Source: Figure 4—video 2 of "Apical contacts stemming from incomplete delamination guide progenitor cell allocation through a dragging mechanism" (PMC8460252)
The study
The authors use live imaging and mechanical perturbation in zebrafish embryos to ask how dorsal forerunner cells (DFCs), the progenitors of the laterality organ, move during epiboly, and whether the surface epithelium (enveloping layer, EVL) and the yolk syncytial layer play a part.

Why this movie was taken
It is a laser-cutting test in one Tg(actb1:myl12.1-GFP) embryo at 70% epiboly. The grey signal is GFP-tagged myosin light chain (Myl12.1). Left panel: confocal plane at the EVL, where orange arrows mark the apical attachments of two DFCs. Right panel: deeper plane at the level of the DFC nuclei. Dorsal view, animal pole up, vegetal down. A UV laser cuts an EVL cortical junction just vegetal to the attachments, along a line (about 10 µm in the methods) marked in red. The printed clock runs from -102 s to 172 s, with 0 at the cut; the frame interval is not stated. Scale bar 20 µm.

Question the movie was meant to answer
Do the apical attachments and the DFC bodies change position or shape after the cut, and if so, in which direction and when?

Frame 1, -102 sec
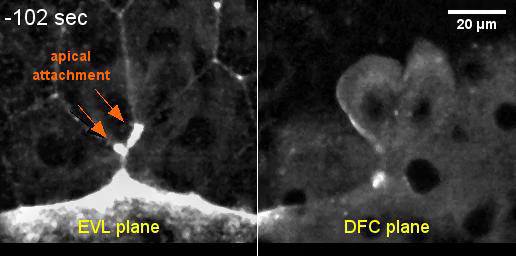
The dorsal margin of this embryo couples three layers. The EVL is a thin, tight epithelium that spreads toward the vegetal pole. The yolk syncytial layer (YSL) borders it, and in zebrafish epiboly a contractile actomyosin band there helps tow the EVL margin vegetally [PMC12912265]. DFCs lie beneath the EVL, and other work shows that they delaminate by apical constriction and keep small, ZO-1-rich apical domains linked to it [PMC12316458]. The cut will test whether EVL tension, passed through these attachments, holds or pulls the DFCs vegetally.

Before the cut, Myl12.1 is concentrated in two compact attachments, consistent with contractile apical domains. They lie end to end where EVL cell-cell junctions converge, and a short junctional segment joins them to the myosin-rich margin. The margin rises to a peak exactly where that segment meets it, suggesting that the junction is under tension and locally resists the margin's vegetal advance, although shape alone cannot measure force.

In the deeper plane, the two DFC bodies lie side by side with dark nuclei, animal to the attachments. One narrows into a myosin-lined neck pointing vegetally, as expected if its body trails an anchored apex. The bright spot beyond the neck lies near the margin's peak, so it may belong to the margin or to an attachment.

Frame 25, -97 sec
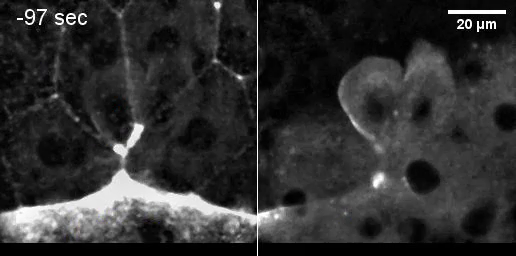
Neither the DFCs nor the EVL margin visibly moves over these 5 s. The attachments, the margin's peak and the two DFC bodies keep their positions and shapes, so the linkage is mechanically steady on this timescale, a useful baseline for a cut that should act within seconds if tension is high. Steadiness does not mean slack, because opposing pulls can balance.

With the arrows gone, a thin, beaded EVL junction can be followed to the more vegetal attachment, so that attachment sits at a vertex. A vertex could let it receive forces from several EVL borders, although their tensions are unknown.

A faint tapering outline also converges there. It overlies the DFC with the neck, so it is probably that body seen through the EVL plane. The neck's tip lies beneath this attachment, while the separate bright spot lies beneath the peak, making it more likely margin myosin.

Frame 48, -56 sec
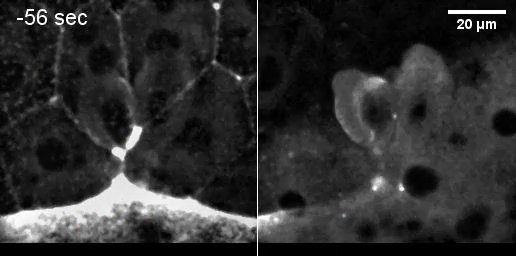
The DFC with the vegetal neck blebs while its apex stays anchored. Between -92 and -83 s a smooth, myosin-poor bulge appears outside its myosin-lined flank, on the side away from its partner. By about -69 s it has spread along most of that flank, and then growth slows.

The original myosin arc stays behind as an internal crescent beside the nucleus. This fits membrane peeling off the cortex and filling with cytoplasm under pressure, possibly generated by cortical contraction. By -56 s the bleb's outer edge carries more Myl12.1 and the crescent looks more diffuse, probably as a new cortex assembles and the old one disassembles. A neighbouring cell sliding in is less likely, since the bulge starts at the flank and has no nucleus visible.

The bleb points sideways, and the rest of the system only creeps vegetally: the attachments and the contact between the two bodies by about 1 µm, the margin by about 1.5 µm, so the linking segment lengthens slightly. DFC bodies thus change shape spontaneously before the cut, so later shape changes alone cannot be credited to released tension.

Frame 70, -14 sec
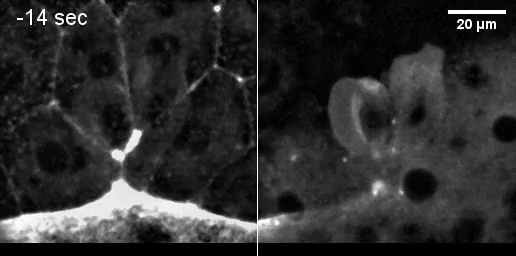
The DFC with the vegetal neck repeats its bleb cycle while its apex stays anchored. Between -56 and -42 s Myl12.1 strengthens along the first bleb's outer edge and the inner crescent fades, supporting cortical reassembly, while another bulge forms at the animal end by -51 s. At -37 s a new myosin-poor bulge emerges outside the rebuilt flank near its animal end. By -28 s it has enlarged, and it then spreads vegetally along the flank, leaving that cortex as a fresh internal crescent. The second DFC also remodels, its smooth animal dome becoming angular with a small protrusion.

The bodies are therefore dynamic at their free ends, while both attachments stay compact. The attachments, nearby EVL vertices and deeper structures shift vegetally by roughly 1-2 µm, which could be epiboly or sample drift. The margin's peak advances about 2 µm against 1 µm for the attachments, so the linking segment stretches by nearly 2 µm and its Myl12.1 thins out. The margin is probably drawing the junction out while the apices lag. Any post-cut recoil must exceed this slow background motion.

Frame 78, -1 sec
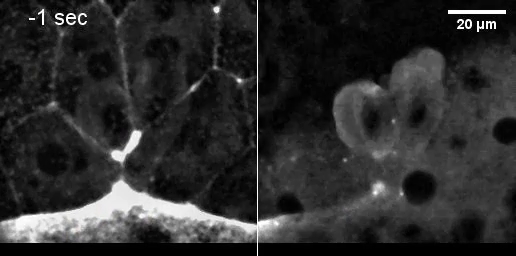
The blebbing DFC is rebuilding its cortex for another round, and its flank now begins to draw back. From -10 s to -1 s Myl12.1 fades from the inner crescent and gathers along the bleb's outer edge, which retreats about 1-2 µm toward the nucleus. This fits new actomyosin contracting beneath the bare membrane, a step that typically ends a bleb. Myosin also strengthens at the body's vegetal end, facing the neck, perhaps through local contraction or because more of that cortex enters the focal plane.

The second DFC's angular protrusion swells into a smooth dome by -1 s, with a faint myosin band beneath it, so it is probably blebbing too.

The two apical attachments still meet end to end across a slightly dimmer notch and stay compact. They and the margin's peak barely move, and the linking segment, though thin, remains intact. This steady linkage is the last pre-cut reference.

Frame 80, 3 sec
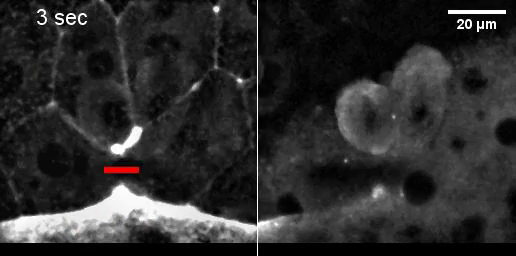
The EVL recoils on both sides of the cut, so the severed link was under tension. Between -1 and 3 s the paired attachments jump about 2 µm toward the animal pole while the margin's peak drops nearly 2 µm vegetally, widening the gap from roughly 6 to 10 µm. Distant EVL vertices shift by 0.5 µm or less, so this is local recoil, far faster than the earlier drift and opposite to it for the attachments. EVL tension from the animal side probably pulls them back, and the margin no longer holds them. The attachments stay compact, myosin-rich and joined.

Deeper, the DFC bodies begin to follow their apices. The blebbing DFC's vegetal end and a small Myl12.1 spot at the contact between the two bodies move about 1.5 µm animalward, and the partner's nucleus nearly 1 µm, while a round dark structure beside the margin stays put. The margin's own bright spot drops with the peak, confirming it as margin myosin. The blebbing DFC loses its tapered vegetal end and rounds up, with Myl12.1 now nearly continuous around it, as expected if a vegetal pull on the body is lost, although bleb cycles were already reshaping both cells. The dark band beneath the cut is probably bleaching or laser damage.

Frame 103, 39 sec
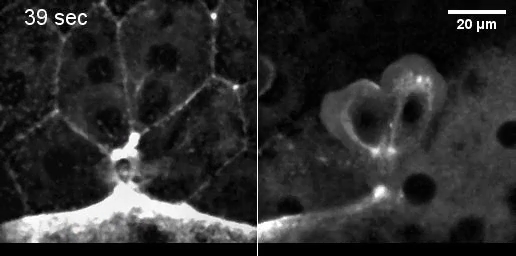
The DFC bodies recoil with their apices, and then a wound response in the severed EVL draws everything back. From 3 to 12 s the attachments creep about another 1 µm animalward, and the gap peaks near 12 µm. By 12-17 s both DFC nuclei, the contact between the bodies and the first DFC's vegetal end lie 2-3.5 µm animal to their pre-cut places, while structures on the margin's side hold or move vegetally. The vegetal pull on the DFCs therefore passed through the apical linkage.

From about 17-26 s attachments and bodies reverse together. Myl12.1 gathers around a small round hole at the cut, faint at 26 s and strong by 39 s, bridging attachments and margin, and the gap has shrunk to about 7 µm by 35 s as the margin's peak rises. This fits an actomyosin ring assembling to close a wound, as in other epithelia. Flanking EVL vertices also shift vegetally by 2-3 µm and slightly inward, so the tissue is probably pulled along, with epiboly or drift contributing.

As they return, the bodies regain a taper, and each gathers a bright Myl12.1 focus at its vegetal tip while the cortex brightens. By 39 s the nuclei are back near their pre-cut level. Both cells keep blebbing at their animal and outer sides, leaving myosin remnants inside, so the cut did not stop that activity. The dark band in the deeper plane fades by about 17 s, favouring bleaching.

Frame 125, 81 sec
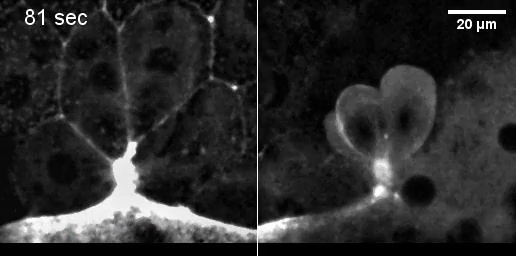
The wound response restores a contractile bridge between the margin and the DFC apices, and the DFC bodies move with it past their pre-cut position. The Myl12.1-lined hole narrows from 39 to 58 s and is filled by 67 s, consistent with ring contraction closing the wound. The attachments advance about 3 µm toward the margin, further than the flanking EVL vertices (under 2 µm), so tissue drift alone probably cannot explain it.

The DFC nuclei and the contact between the bodies also shift about 3-4 µm vegetally, while the deep margin spot stays put, continuing the return that began after the recoil. The partner's nucleus also moves about 2 µm sideways toward the first DFC. A Myl12.1 plug grows between the bodies' vegetal tips and the margin spot, perhaps contractile tissue reaching deeper, although glare from the bright EVL may contribute. This suggests that force from the closing wound reaches the bodies through their apices.

Blebbing continues: the DFC that blebbed first rebuilds its outer flank's cortex by 53 s, blebs at its animal end, then bulges sideways again by 81 s. Its partner's inner myosin disperses beneath a smooth dome.

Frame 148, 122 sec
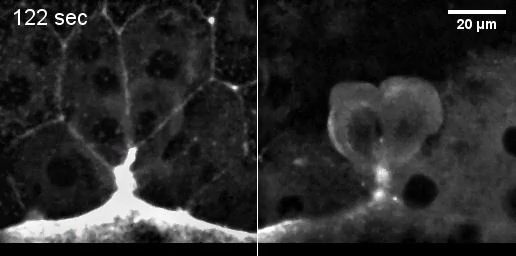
The resealed EVL keeps drawing the DFC apices toward the margin, but more slowly, and the whole margin is now advancing too. The attachments move another 2-2.5 µm vegetally, nearby EVL vertices about 1 µm or less, and the margin's flanks about 1.5 µm. The Myl12.1 bridge therefore shortens by only about 1 µm, consistent with weaker continuing contraction on top of epiboly or drift, although saturated signal hides its internal structure.

The DFC bodies follow unevenly: the first DFC's nucleus moves about 1 µm, its partner's about 3 µm, and the deep margin spot itself about 1 µm, so most of the first body's movement needs no pull from the bridge. The deep plug draws closer to the margin spot and becomes smaller and dimmer, perhaps as tissue shortens or leaves this plane.

Blebbing continues at the free ends. The first DFC's side bulge grows to about 94 s, then a second bulge spreads over its animal end by 108 s. Its partner blebs at its animal outer corner from 99 s. By 122 s both inner crescents have faded, and Myl12.1 lines the first DFC's new flank, fitting cortical rebuilding. The bodies become shorter and broader, which blebbing may explain as much as the pull.

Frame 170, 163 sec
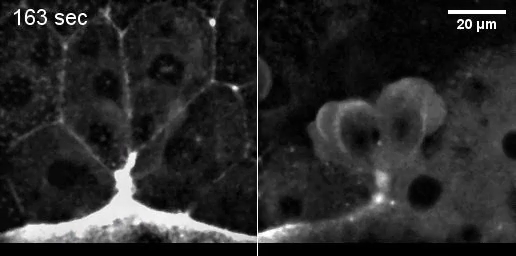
The resealed EVL and the DFC apices now move nearly as a unit, so the contractile pull that followed wound closure has largely run down. The attachments advance about 1.5 µm vegetally, but the margin's flanks, nearby EVL vertices and the deep margin spot shift about 1-1.5 µm too. Epiboly or drift can therefore explain most of this, and the Myl12.1 bridge barely shortens.

The DFC bodies mainly change shape. In the DFC whose flank had just rebuilt, the animal end retracts 5-6 µm as Myl12.1 concentrates into a strong arc there, consistent with cortical contraction ending that bleb. By 136 s a myosin-poor bleb bursts through its outer flank, perhaps because contraction raises pressure, then spreads vegetally; by 163 s its rim is gaining Myl12.1 and a further bulge lies vegetal to it. Its partner blebs at the animal end, then spills over its outer flank by 163 s, leaving an internal myosin crescent. The first DFC's nucleus advances just under 2 µm, little more than the margin spot, and its partner's hardly moves, so the first body's shortening reflects bleb retraction more than vegetal traction.

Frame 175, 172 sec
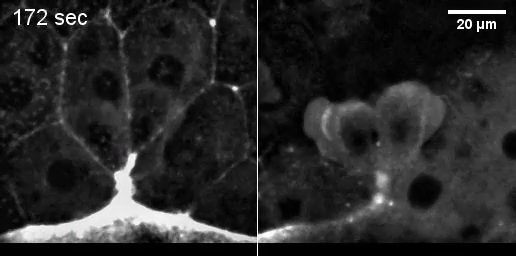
The DFC whose flank was gaining myosin now fires another bleb through that freshly rebuilt cortex, while its apex stays anchored. At 163 s the newest bulge lay low on the outer flank. By 168 s a rounded, myosin-poor bleb stands outside the rim nearer the animal end, and by 172 s it has enlarged further that way as the lower flank draws in slightly. The rim, brighter at 168 s, is left behind as a strong internal crescent, and the older crescent beside the nucleus fades. Two nested crescents thus record successive cortices, the inner probably disassembling. Pressure from contraction of the new cortex may drive each round. The partner keeps its outer bleb, with a weakening crescent inside.

The attachments, Myl12.1 bridge, margin and nuclei barely move, so blebbing continues without net body displacement. Over the whole movie, the apices recoiled animalward within seconds of the cut, the bodies followed by 2-3 µm over the next 10-15 s, and both then moved vegetally as the wound closed and the bridge re-formed.

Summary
Two blebbing DFCs hang from small, myosin-rich apices fixed where EVL junctions converge, joined to the contractile margin by a short junction. From -102 to -1 s the apices crept about 2 µm vegetally and the margin's peak nearly 4 µm, so the linking junction more than doubled in length and its Myl12.1 thinned. Meanwhile Myl12.1-poor blebs repeatedly expanded and their cortex was rebuilt at the cells' free ends.

By 3 s after the cut, the apices had sprung about 2 µm animalward and the margin's peak nearly 2 µm vegetally, revealing tension in the junction. The DFC bodies followed, reaching 2-3 µm animalward by 12-17 s, as the gap peaked near 12 µm. From about 17-26 s apices and bodies reversed, and by 39 s Myl12.1 ringed the wound, which filled by 67 s, leaving a dense bridge to the margin.

Between their most animal positions and 122 s, the apices moved about 8 µm vegetally and the nuclei about 7 µm, against roughly 2-5 µm for EVL vertices. Bulk tissue advance therefore contributed, but the wound bridge probably added to it. Movement then slowed while blebbing continued to 172 s.

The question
The movie answers yes for both apices and bodies. Between -1 and 3 s the attachments recoil animalward, staying compact, while distant EVL vertices hold nearly still. They reverse by 26 s and move vegetally through 122 s.

The DFC bodies recoil in the same direction with a lag of seconds. At 3 s the first DFC loses its vegetal taper and rounds, and the contact between the bodies has moved about 1.5 µm animalward. By 12-17 s nuclei and that DFC's vegetal end are displaced 2-3.5 µm, while deep structures beside the margin hold or move vegetally. The nuclei are back near their pre-cut level by 39 s and then go on about 5 µm to 122 s, more than EVL vertices (under 3 µm).

Blebbing before the cut confounds the shape changes, but not the shift of nuclei, contact and vegetal end together. One embryo, wound repair and no uncut control still limit attribution, especially of the later vegetal movement.

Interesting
First, DFCs bleb repeatedly at their free ends, before and after the cut, leaving old cortices as nested Myl12.1 crescents (-14, 172 s). Bleb-like DFC protrusions have been described at the cluster's border, where they retract on touching other cells [PMC4958335]. Here they could mean high cortical contractility or weak membrane-cortex attachment. I am fairly sure of blebbing, unsure of function. Membrane and F-actin markers, with mosaic myosin inhibition or activated Ezrin, would test it.

Second, the EVL assembles a Myl12.1 ring by 39 s and closes the wound by 67 s, then keeps a bridge drawing the apices marginward. Repair may restore the linkage. Closure is clear; traction is probable. Recutting the bridge, or cutting an EVL junction without DFCs, would test it.

Third, the apices complete most of their recoil by 3 s, whereas the nuclei take until 12-17 s. A viscoelastic link or drag from neighbours could cause the lag. I am sure the bodies recoil, moderately sure of the lag, since one time point falls in the fast phase, and unsure of its cause. Faster volumetric imaging and cutting the apical neck could distinguish these.

